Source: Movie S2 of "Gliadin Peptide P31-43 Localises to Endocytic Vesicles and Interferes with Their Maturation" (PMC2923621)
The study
The authors give human intestinal epithelial CaCo-2 cells fluorescent peptides from the wheat protein gliadin, P31-43 and a comparison peptide P57-68, and study how the endocytic vesicles that carry them behave. The work concerns celiac disease.

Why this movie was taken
It is one of a pair of live confocal recordings, one per peptide. Going by the order in the text, this one should be P57-68 labelled with lissamine (red), but the caption does not name the peptide. Cells were given peptide for 30 min and filmed either straight after or following a 3 h chase; which of these is shown is not stated. Single red-channel view. The green marks and lines are not fluorescence: they are tracks drawn over the images by software, from vesicle positions marked by an observer in successive frames. The methods give one image every 30 s for 10 min; the file has 20 frames. No clock or scale bar is visible in the frames supplied.

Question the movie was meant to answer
How do individual peptide-carrying vesicles move, if at all, during the observation period?

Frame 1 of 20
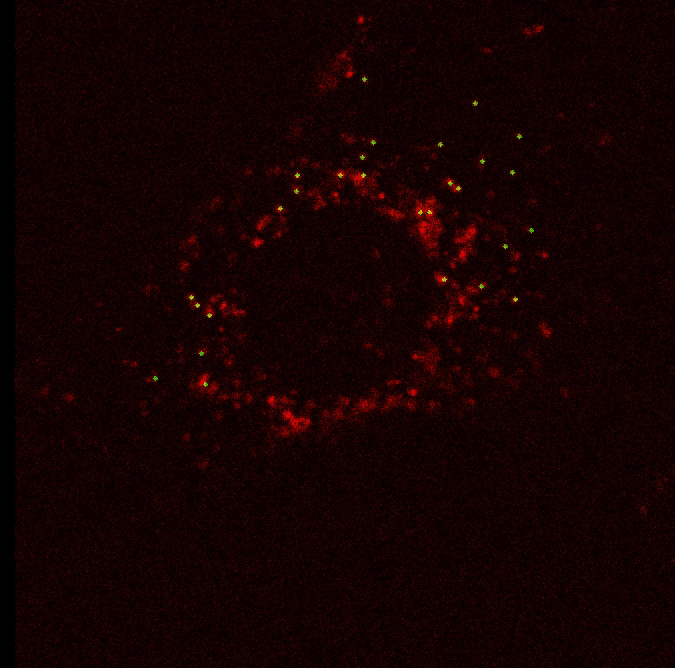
A CaCo-2 intestinal epithelial cell has taken up fluorescent gliadin peptide, probably P57-68, and holds it in many separate endocytic vesicles. The lissamine signal is punctate and surrounds a large, nearly unlabelled region that is most likely the nucleus, so the peptide appears enclosed in membrane compartments rather than spread through the cytosol.

In epithelial cells generally, internalised cargo enters early endosomes, which either recycle it or mature into late endosomes and fuse with lysosomes, where peptides are degraded. Where microtubules radiate from the cell centre, dynein carries many maturing vesicles inward, kinesins pull others outward, and vesicles between runs jiggle or stay tethered. Motility therefore gives an indirect view of trafficking, which is what the tracks will test in this peptide for comparison with P31-43.

At the start, vesicles crowd unevenly around the nucleus, in places merging into patches that could be clustered endosomes or larger compartments. Fainter, isolated puncta lie farther out. This fits cargo that has partly moved inward, but without organelle markers or a known chase time, the stage cannot be assigned. The observer's starting marks cover both perinuclear and peripheral vesicles, each on peptide signal, although a few outlying ones are dim; the ring along the lower nuclear edge is left unmarked. One frame cannot show movement, and 30 s sampling may miss brief motor-driven runs.

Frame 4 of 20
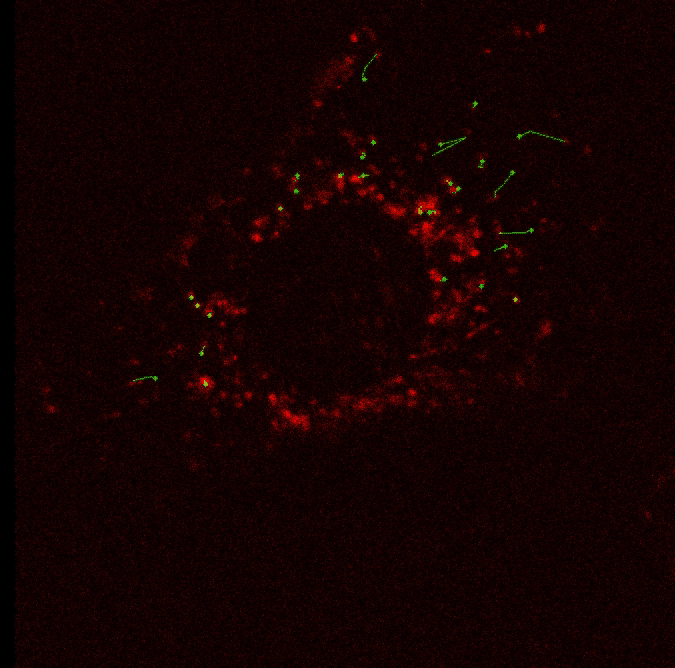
The vesicles now divide into a mobile peripheral group and a largely stationary group near the nucleus. Over about 90 s, several outer vesicles travel away from their starting marks, while most tracked vesicles beside the nucleus barely shift and the clusters there persist.

Travel goes both ways: three peripheral vesicles on one flank move toward the nucleus, while others move outward. Movement is also intermittent. One inward vesicle covers most of its path in a single interval and then nearly stops, while an outward one on the opposite flank sits still before jumping. Another track runs outward and then doubles back, but hardly any peptide signal lies at its inner end, so that reversal may be a wrong link between two vesicles.

Abrupt, fairly straight displacements in different directions, separated by pauses, suggest motor-driven transport, probably dynein and kinesin acting on microtubules, rather than drift of the whole cell, which is far smaller. The still vesicles may be tethered, crowded or between runs. Beside the nucleus, a thin streak of peptide signal extends from a bright punctum and could be a tubular endosome or aligned vesicles. Mixed directions do not yet show net delivery inward.

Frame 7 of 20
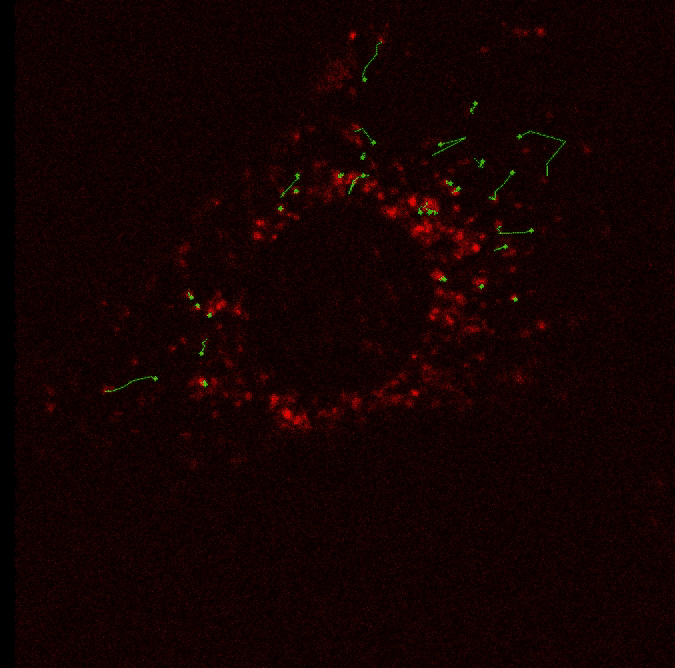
Vesicles near the nucleus can switch from rest to transport, so the division into mobile and stationary groups now looks like a difference in how often vesicles move rather than two fixed populations. In the first 30 s of this interval, three vesicles that had barely moved beside or just outside the perinuclear ring jump: one inward toward the nuclear edge, one obliquely along the ring, one outward. In the next 30 s the inward one goes back over most of its path, the outward one takes a short sideways step, and the third hardly moves; after that all three are nearly still.

Farther out, the opposite switch occurs. Two vesicles that had run inward now only jiggle, while two others keep travelling outward over successive intervals. Another outward traveller turns sharply back toward the nucleus, then slows, perhaps by changing motor or microtubule track. Neighbours moving independently again argues against whole-cell drift.

Most tracked perinuclear vesicles remain nearly still, probably tethered or crowded. The clearest streak of peptide signal shortens and thickens into a compact patch in the same place, as a retracting tubule or vesicles closing up would do; simple loss of focus explains this less well. Net inward delivery is still not evident.

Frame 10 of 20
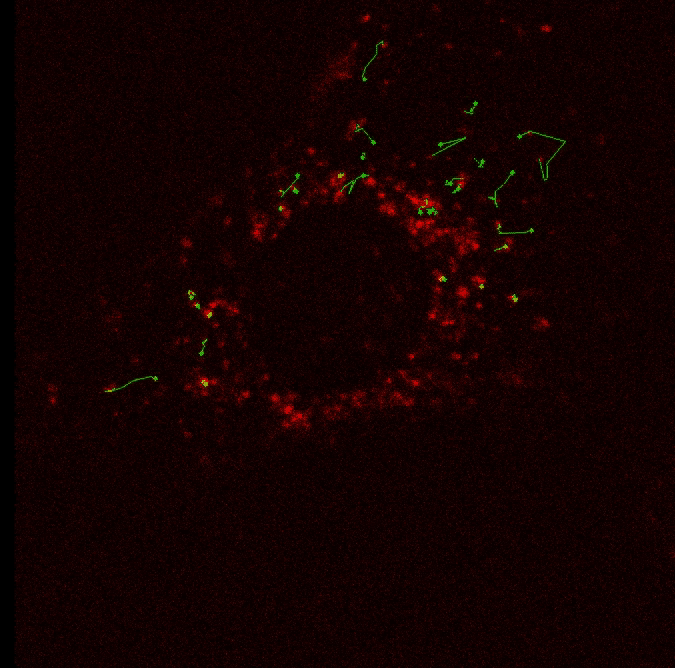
Transport of the peptide vesicles has quietened, with long runs giving way to short steps and local jiggling, yet some vesicles still restart or reverse. The two vesicles that had kept travelling outward over successive intervals, from different sides of the cell, now hardly move from where they stopped. Several earlier inward movers also stay put.

Two restarts come in the last 30 s. A vesicle outside the ring, which had made only small steps, moves sideways and slightly outward, while the peripheral vesicle that had turned sharply reverses and runs back outward over about half its earlier inward leg. Beside the nucleus, another tracked path lengthens in short steps along the ring. Pauses followed by abrupt steps fit intermittent motor engagement, perhaps with dynein and kinesin competing on one vesicle, although the motors are not seen.

Most perinuclear clusters hold their positions, so the ring behaves as a retention zone, probably through tethering or crowding, but its members still rearrange: two separate puncta on the ring draw together into one patch. Peptide puncta beside one nuclear edge now form a short arc, either aligned vesicles or a tubule. No common inward flow has appeared.

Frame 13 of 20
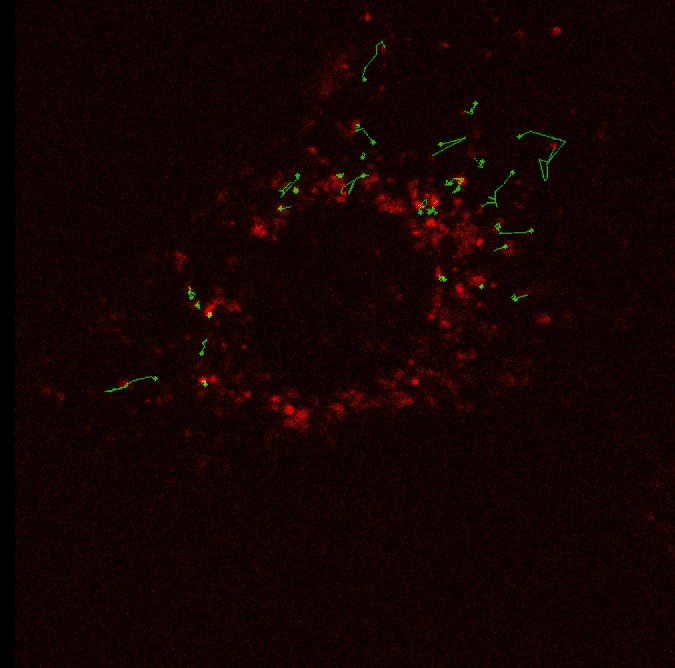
Peptide vesicles are restarting after the quieter spell, and two peripheral ones turn back along routes they used earlier. The far outward traveller, which had seemed stopped, moves partway back toward the nucleus close to its original path, mostly within the first minute. On the opposite flank, the vesicle that had turned sharply rejoins its earlier course and follows it outward, mostly in the middle 30 s, then slows. Such retracing strengthens the case for transport along persisting tracks, probably microtubules, with the dominant motor switching between dynein and kinesin. The earlier pauses were therefore not permanent arrest.

Another flank vesicle, almost still until now, jumps outward in the last interval, while a neighbour steps inward. Just outside the ring, two vesicles shift back and forth with little net gain. Large perinuclear clusters stay put, and the arc beside the nucleus persists, unlike the earlier brief streak, so it is more likely a stable row of vesicles or a long-lived tubule. At the opposite nuclear edge, peptide signal fills the gap between two bright puncta and makes a thin line along the nucleus, by alignment of vesicles or growth of a tubule. Opposing movements still give no clear net delivery.

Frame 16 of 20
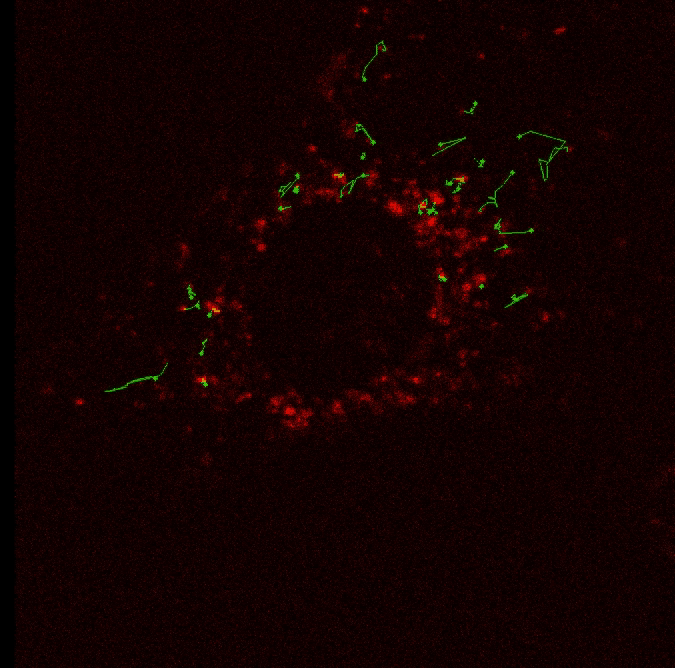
Some peptide vesicles keep shuttling over shared paths, so individual movements largely cancel out. The far outward traveller completes its return, and in the last 30 s passes its starting point and heads closer to the nucleus along a new angle, though its punctum is dim by then. On the opposite flank, the vesicle that had just jumped outward jumps inward past its start in the first 30 s, then travels back outward along nearly the same line. Another vesicle outside the ring goes back along its old outward path by its track, and the sharply turning vesicle edges outward to near its old turning point. These reversals again suggest microtubule transport with alternating motor dominance.

Beside the nucleus, two neighbours separate over the last minute, one stepping inward and the other outward. Most tracked vesicles hardly move. The arc at that nuclear edge contracts into a compact cluster with a detached punctum, making the long-lived tubule suggested earlier less likely than a row of vesicles, while the thin line at the opposite edge persists. Elsewhere on the ring, the patch formed when two puncta came together separates into two again, so neighbouring vesicles moving apart is likelier than fission.

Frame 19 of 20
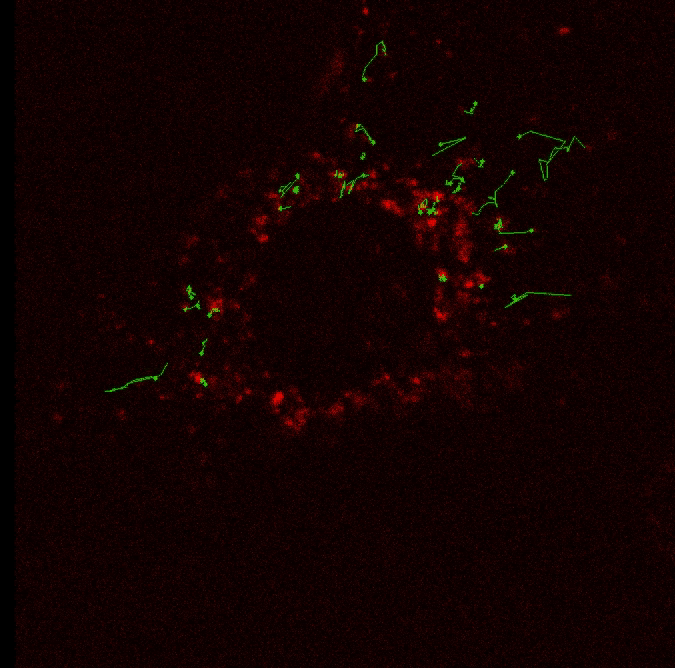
Some peptide vesicles still make long runs after repeated shuttling, so reversal does not keep them confined to short paths. In the first 30 s, a flank vesicle that had shuttled around its start runs outward by about a quarter of the nuclear width, farther than any of its earlier steps; its track then stops lengthening and its punctum fades from view. The sharply turning vesicle waits, then steps outward past its old turning point and, 30 s later, sideways along the periphery. The outward bursts fit plus-end, probably kinesin-driven, transport if microtubules radiate outward as expected, while the sideways step may mean a change of microtubule.

Traffic remains mixed: one vesicle just outside the ring moves outward over two intervals, another steps inward, and one on the ring moves back and forth. The former far traveller can no longer be seen at its track end, so it is lost rather than shown to pause.

Most perinuclear vesicles stay put, although nearby puncta gather into an elongated patch, which could be clustering or fusion. At the nuclear edge opposite the former arc, the thin line of peptide signal between two bright puncta has now lasted more than three minutes, so a tubule there remains possible, as does a stable row of vesicles.

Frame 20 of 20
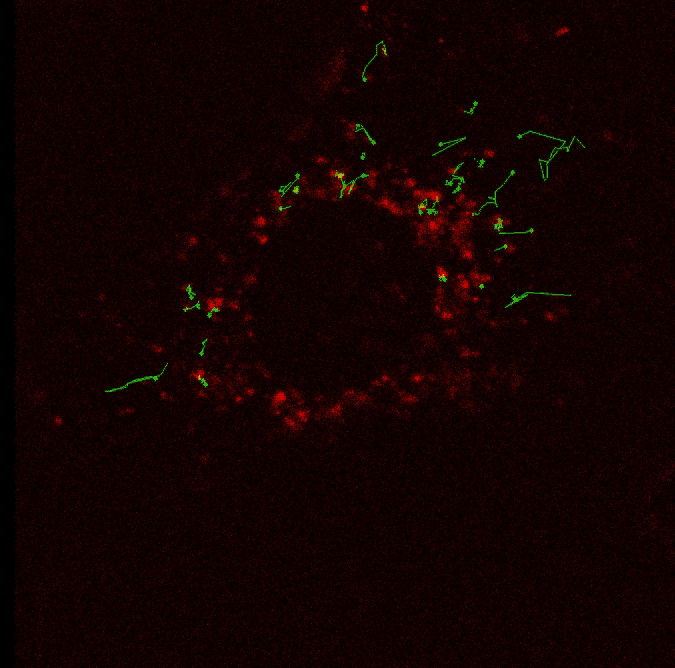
The peptide vesicles end the recording in a fairly quiet interval, with the perinuclear store largely in place. The vesicle just outside the ring that had been moving outward turns and steps partway back, and one tracked vesicle on the ring, which had mostly jiggled, steps toward the nuclear edge; most others shift little. The two recent outward runners add no visible path, but without a clear punctum at either track end, a pause cannot be told from loss of focus or the end of tracking.

Beside the nucleus, the two bright ends of the edge signal remain, joined by fainter label, so a tubule and a row of vesicles both remain possible. Bright clusters elsewhere on the ring persist.

Over the movie, a minority of vesicles made intermittent runs in both directions, probably through dynein and kinesin on microtubules, while many stayed local. No obvious net delivery or dispersal of peptide emerged. This argues against general transport arrest, but cannot show whether the peptide reached lysosomes or how P31-43 differs.

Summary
The CaCo-2 cell holds internalised gliadin peptide, probably P57-68, in separate vesicles crowded around an unlabelled region that is most likely the nucleus. Such cargo is generally sorted in endosomes, then recycled or sent to lysosomes, while dynein and kinesin move vesicles along microtubules.

By 1.5 min, several peripheral vesicles had run inward or outward, while most tracked perinuclear ones barely moved. By 3 min, some vesicles at the ring had jumped, one of them going back over most of its path, so resting vesicles could become mobile. Tracks lengthened less by 4.5 min, although some may simply have ended. From 4.5 to 7.5 min, one far traveller returned along its outward route and others reversed. By 9 min, a shuttling vesicle had run outward by about a quarter of the nuclear width in one 30 s interval. At 9.5 min the perinuclear store was still largely in place.

The peptide therefore stayed distributed between a persistent perinuclear store and intermittently moving vesicles. The whole cell slid slowly by only about 4% of the nuclear width, too little to explain the runs, though it could add to small jiggles. No clear net delivery appeared, and the motors, microtubules and endosomal stage were not identified.

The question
Individual vesicles do move, but very unequally. A minority make abrupt runs inward, outward or obliquely, separated by pauses and sometimes reversals, while many tracked vesicles only jiggle. Frame 7 shows both classes, frames 13 and 16 show the far traveller's return, and frames 16 to 17 show the long outward run of a vesicle that had shuttled locally.

The movie answers the question clearly for the presence and variety of movement, but only partly for how vesicles move. The 30 s interval can hide runs and confuse identities, several track ends lack a clear punctum, the lower ring was not tracked, and no scale allows speeds. On its own it cannot show how P31-43 differs. In the companion recording far fewer tracks are long, but its peptide and scale are not stated. The same group elsewhere describes P31-43 as reducing the motility of early endocytic vesicles (PMC3045409) and P57-68 as not delaying trafficking (PMC6050301).

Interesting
First, some vesicles retrace earlier routes (frames 10 to 16). They may reuse persistent microtubules while dynein and kinesin alternate; purified dynein and kinesin-3 on artificial vesicles are enough to give runs, pauses and reversals (PMC10662051). I am moderately confident of the retracing, less of the mechanism. Imaging at one or more frames per second with labelled microtubules, then acute motor inhibition or nocodazole, would test it.

Second, clusters persist around the nucleus while longer runs occur mainly farther out. The store could reflect tethering, crowding or later endosomal stages. I am fairly sure of the persistence, but unsure of the cause, because tracked vesicles were selected by an observer. Automated three-dimensional tracking with EEA1, Rab7 and LAMP1 markers would test whether compartment identity or position predicts mobility.

Third, elongated peptide structures beside the nucleus have different fates. An early streak shortens into a compact patch, an arc at one nuclear edge contracts into a cluster, and a thin line at the opposite edge lasts from about 5.5 min to the end. Two puncta elsewhere on the ring join and later part. These could be tubules or rows of vesicles, with changes of focus adding to the effect. I am fairly confident of the shapes, but not of what they are. Fast super-resolution volumes with a membrane marker, or correlative electron microscopy, would distinguish these.

